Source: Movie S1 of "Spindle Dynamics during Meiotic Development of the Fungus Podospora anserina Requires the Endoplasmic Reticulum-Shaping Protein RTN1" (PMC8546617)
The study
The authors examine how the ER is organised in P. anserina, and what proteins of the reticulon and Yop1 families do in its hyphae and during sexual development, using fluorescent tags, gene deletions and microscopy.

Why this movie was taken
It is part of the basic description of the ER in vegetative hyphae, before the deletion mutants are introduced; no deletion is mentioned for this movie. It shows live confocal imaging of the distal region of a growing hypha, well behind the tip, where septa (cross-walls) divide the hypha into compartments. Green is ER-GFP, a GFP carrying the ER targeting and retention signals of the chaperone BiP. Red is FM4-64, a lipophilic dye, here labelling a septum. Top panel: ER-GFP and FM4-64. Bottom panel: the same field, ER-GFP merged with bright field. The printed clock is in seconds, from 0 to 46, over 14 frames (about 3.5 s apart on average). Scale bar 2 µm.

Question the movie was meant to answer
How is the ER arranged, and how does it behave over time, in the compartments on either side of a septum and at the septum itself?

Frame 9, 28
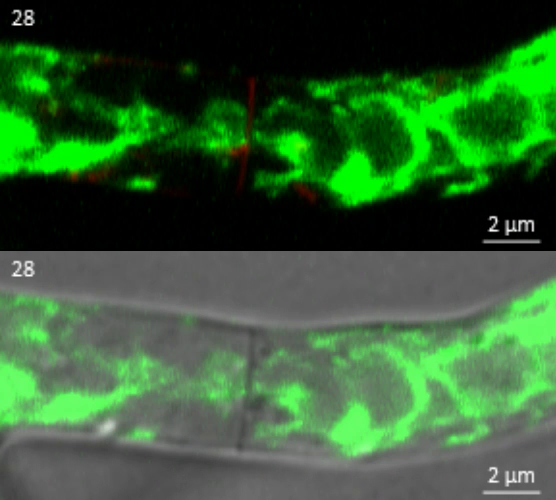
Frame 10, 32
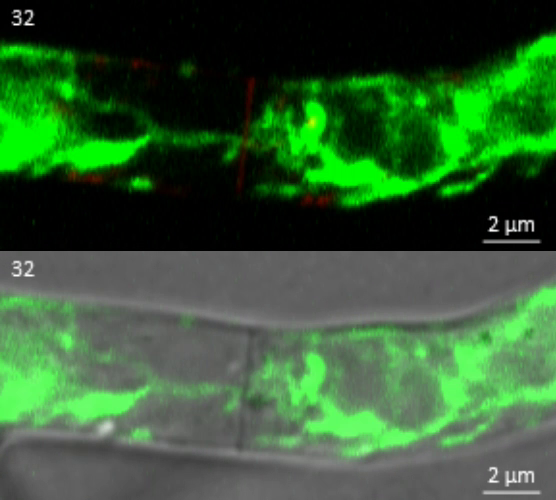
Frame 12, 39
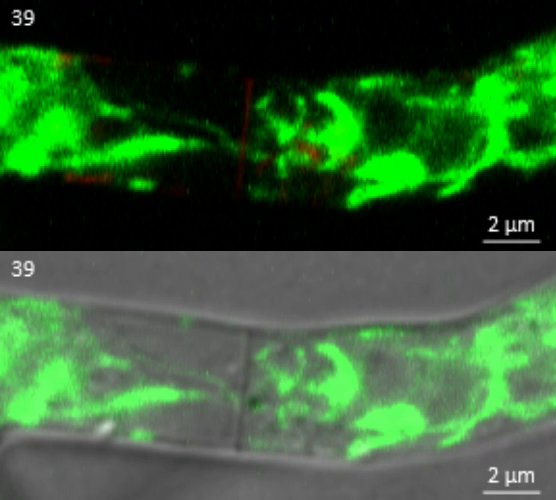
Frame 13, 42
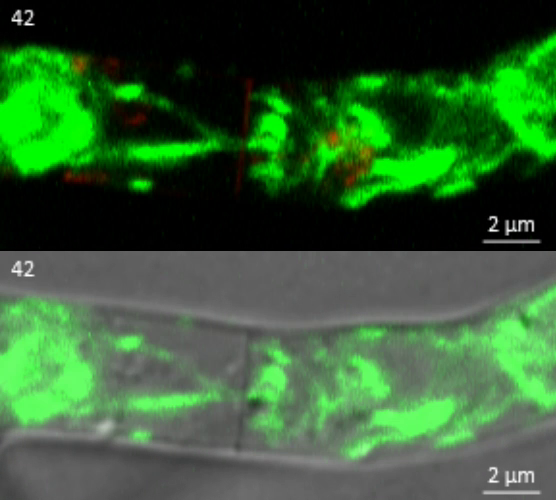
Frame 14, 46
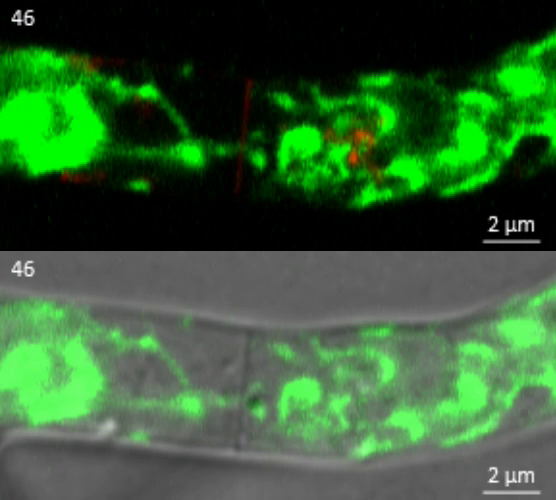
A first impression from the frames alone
A thin ER strand returns to one fixed mid-wall site, with ER-GFP signal on the wall line. Seen: a strand reaches mid-wall at 32 s, shows a gap at 35 s, curves back at 39 s, and at 42-46 s continues onto the wall line in one short stretch. The same site is used while the surrounding ER is rearranged. Inference: ER threads an open central pore and the link can break and re-form within seconds. The pore is not resolved and blur from ER on both faces could add signal on the wall.

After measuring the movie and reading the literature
ER strand meets the septal pore
At the single cross-wall filmed in a fungal hypha, a thread of endoplasmic reticulum meets a small mid-wall spot near a gap in the wall stain, so it probably runs through the wall's pore, as the authors already say; that the link breaks and re-forms is not shown.

The two decisive tests, exchange of lumenal GFP across the septum and resolving the pore, cannot be made from this movie, and everything below rests on one septum in one hypha.

Septa in ascomycete hyphae have a central pore (established knowledge). Does ER run through it here, and does the link break and re-form?

The basic sighting holds but is too narrow. On the moving wall line, ER-GFP is confined to one mid-wall stretch, peaking at 43-71 in frames 10-14 against 5-9 elsewhere, and the stretch is already lit from frame 2. It is not exactly fixed: relative to the septum's ends it lies about 0.2 µm lower in frames 11-14 than before.

Blur from the two faces was the main worry. A leak model trained on other frames and off-pore rows leaves a significant excess in 12, 11 or 9 of 14 frames as the faces are sampled closer to the wall; within frames 10-14 that is 5, 4 or 3 of 5. Frames 12 and 13 fail the strictest setting and frames 1 and 7 never pass. The wall-to-face ratio beats every off-pore control in 4 of 5 frames, but only 4 of 49 control rows come from that part of the movie. Two ER ends touching the wall therefore remain possible.

The FM4-64 line has a 33% dip at about the same place in frames 1-8, a plausible pore. Its match to the green is borderline early (shift test 0.052) and gone in frames 10-14 (0.37), when the stain has bleached.

The claimed break is not shown. The 35 s gap lies 0.6-1.5 µm left of the wall, in cytoplasm, and still holds about five times background on the strand axis. Signal stays on the wall, though it is low just to the right of it, so a break is not excluded. A strand thinning or leaving a single focal plane between frames 3.5 s apart explains it equally well; the curved strand at 39 s may be another one (inference). Septum and upper hyphal edge also shift slightly.

The source paper already states the main point from this very movie: ER continuity through septal pores, under the title 'ER flow across hyphal compartments'. Fig 1C shows only ER bordering septa; Figs 6, S2 and S3 add nothing. A later P. anserina paper quotes pores of about 200 nm with nuclei squeezing through, consistent with the width seen. None of four other movies shows a septum in the frames viewed.

Verdict: an already reported event. What would be new, rapid loss and return of one strand, is a single unproved case; photobleaching one compartment or fast z-stacks would decide it.

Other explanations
(a) Link truly breaks at 35 s and re-forms by 39 s (1 candidate event). For: the strand falls from 98 to 20 (mean column maximum) and recovers to 52; signal right of the wall is low at 35 s. Against: the main gap is in the left cytoplasm, signal on the wall line persists, residual green is about 5x background, and the curved strand at 39 s may be a different one. About 20%.
(b) ER ends at both faces and blur fills the wall. For: excess shrinks as faces are sampled nearer the wall, and fails in frames 12-13 at 5 px. Against: two ends 2 px from the wall centre would give valley/peak 0.28-0.57 by simulation, measured 0.73-0.87 in frames 11-14. About 20%.
(c) FM4-64 bleed-through into green. Against: red is as strong elsewhere on the wall where green is 5-9. Under 3%.
(d) Drift or focus change. Septum slid about 8 px; lower hyphal wall moved under 0.5 px in y but the upper region about 2 px, so slow deformation or focus change is present. It can explain part of the site shift and the thinning, not the confinement. About 10% as the main cause of the site shift.
(e) Dark body as a plug. Against: stays about 10 px (0.4 µm) off the wall. Its identity is unknown.

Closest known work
Nearest: PMC8546617 (opened), the source itself: same movie, same claim of ER continuity through the pore; what is left is only the seconds-scale thinning of one strand, n = 1 and unproved. PMC13556228 (opened at passages): P. anserina male nuclei squeeze through septal pores; pore about 200 nm (unpublished value there); nuclei in trichogynes, not ER. PMC12427119 (opened at passages): P. anserina mdm10-1 mitochondria occlude septal pores; different organelle. PMC10023807 (opened at passages): A. oryzae septal pore proteins and plugging; no ER strand dynamics in what I read. PMC2690989 (opened at passages): Woronin body tethering and protoplasmic trafficking through pores; not ER. PMC2695808 (abstract only): septa open and close in Schizophyllum. The A. oryzae ER paper cited as ref 49 was not found in the open search and not read.

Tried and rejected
Break at the wall itself: not supported, wall signal persists at 35 s, although green is low just right of the wall. Appearance only at 42-46 s: rejected, lit from frame 2. Exactly fixed site: rejected, shift of about 0.2 µm relative to the septum ends. FM4-64 dip as pore marker in frames 10-14: failed. Bridge in every frame: rejected, frames 1 and 7 show no excess. Other movies as controls: no septa in 4 of 4.

